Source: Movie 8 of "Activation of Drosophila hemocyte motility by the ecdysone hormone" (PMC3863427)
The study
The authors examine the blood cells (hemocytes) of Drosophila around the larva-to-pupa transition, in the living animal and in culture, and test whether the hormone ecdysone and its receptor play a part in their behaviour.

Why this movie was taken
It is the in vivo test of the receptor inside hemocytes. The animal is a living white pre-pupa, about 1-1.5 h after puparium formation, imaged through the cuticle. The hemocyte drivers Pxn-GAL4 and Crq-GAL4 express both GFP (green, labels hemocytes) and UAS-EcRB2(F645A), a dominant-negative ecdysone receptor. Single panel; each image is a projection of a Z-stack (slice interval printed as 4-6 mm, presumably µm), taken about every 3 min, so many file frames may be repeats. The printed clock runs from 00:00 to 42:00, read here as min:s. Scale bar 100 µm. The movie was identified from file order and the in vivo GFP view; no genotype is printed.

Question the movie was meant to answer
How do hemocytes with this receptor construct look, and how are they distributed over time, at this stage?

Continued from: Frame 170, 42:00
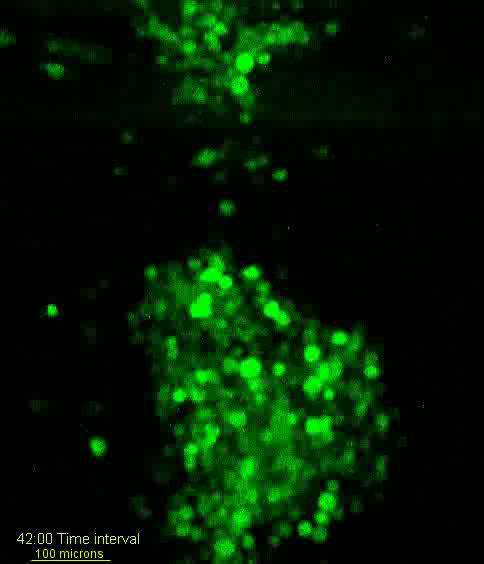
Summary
Hemocytes at this stage either adhere to body-wall or other tissue, or move with the hemolymph or by crawling. Ecdysone, acting through EcR, normally coincides with their mobilisation; these cells carry a receptor that activates target genes poorly. From 00:00 they were mostly rounded and packed into one large aggregate and part of a second, and this held to 42:00. Among cells that could be followed throughout, mostly bright core cells, net movement was typically about 4 µm and rarely above 10 µm.

Change was mainly confined to loosely held cells. The gap-facing shoulder bulged and retracted repeatedly (03:00-06:00, 15:00-27:00, 33:00-39:00), and outlying cells appeared and vanished (12:00, 15:00, 30:00, 33:00), more consistent with hemolymph drift, tissue motion or changing depth than crawling. One lone cell extended a thin process at 06:00, moved 25 µm by 09:00, wandered, then took four steps toward the gap (30:00-42:00, about 50 µm), which fits slow crawling but does not prove it. I saw no lasting dispersal, broad lamellipodia or confirmed engulfment.

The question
Hemocytes with the receptor construct look mainly round and smooth, and stay clustered in two aggregates with sparse cells between and around them. Comparing 00:00, 15:00, 24:00, 30:00 and 42:00 shows the same core arrangement, with turnover at the margins; the repeated clock readings add no time. The companion control prepupa, with the same drivers at about 1 h after puparium formation, differs: most of its cells lie outside dense clumps, many are elongated (some may be streaks of fast-moving cells), and its cell pattern changes far more. After 42 min the pattern still correlates at about 0.64 with its start here, but only 0.2 in the control. That supports a need for ecdysone reception inside hemocytes, as does independent work in which EcR-B1 dominant-negative hemocytes failed to disperse from their patches by 4 h, while control patches, still visible at 1 h, largely had (PMC3812043).

Limits remain. This is one animal of each kind, perhaps from different body regions. In that other study the dominant-negative cells were also more numerous, from extra larval proliferation, so crowding here could partly be a larval effect. Resolution could hide thin protrusions, and the movie cannot separate failure to detach from failure to polarise or crawl.

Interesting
1. A hemocyte that turned up in the gap by 18:00 stays within about 4 µm until 42:00. A drifting cell may have attached, so adhesion could survive the construct. High confidence that it stays; low on its origin. Photoconvert single circulating cells and follow their arrival.

2. Two dim gap cells creep across the gap in the same direction, about 35 µm by 27:00 and 26 µm by 30:00, while other gap cells on either side stay within about 4 µm. A tapered cell beside the second aggregate and the faint band next to it also shift about 18 µm the same way from 03:00 to 42:00. Slow movement of deeper tissue may carry them, though slow crawling is possible for the gap cells. Moderate confidence in the motion, low in its cause. Image faster with a tissue landmark and an F-actin reporter.

3. The lone cell's process at 06:00 points outward and away from the gap, roughly toward the side to which the body then moves, and shortens as it does so. Some protrusive activity may therefore persist; a tether is the alternative. Moderate confidence in the process, low in its role. Image single cells at higher magnification with a membrane reporter.

4. Core cells hold while dim shoulder cells swing back and forth, suggesting an anchored layer beside a weakly attached one. Moderate confidence in the difference, low in its cause. Track cells in 3D with tracer beads in the hemolymph, and perturb integrin or other adhesion genes.

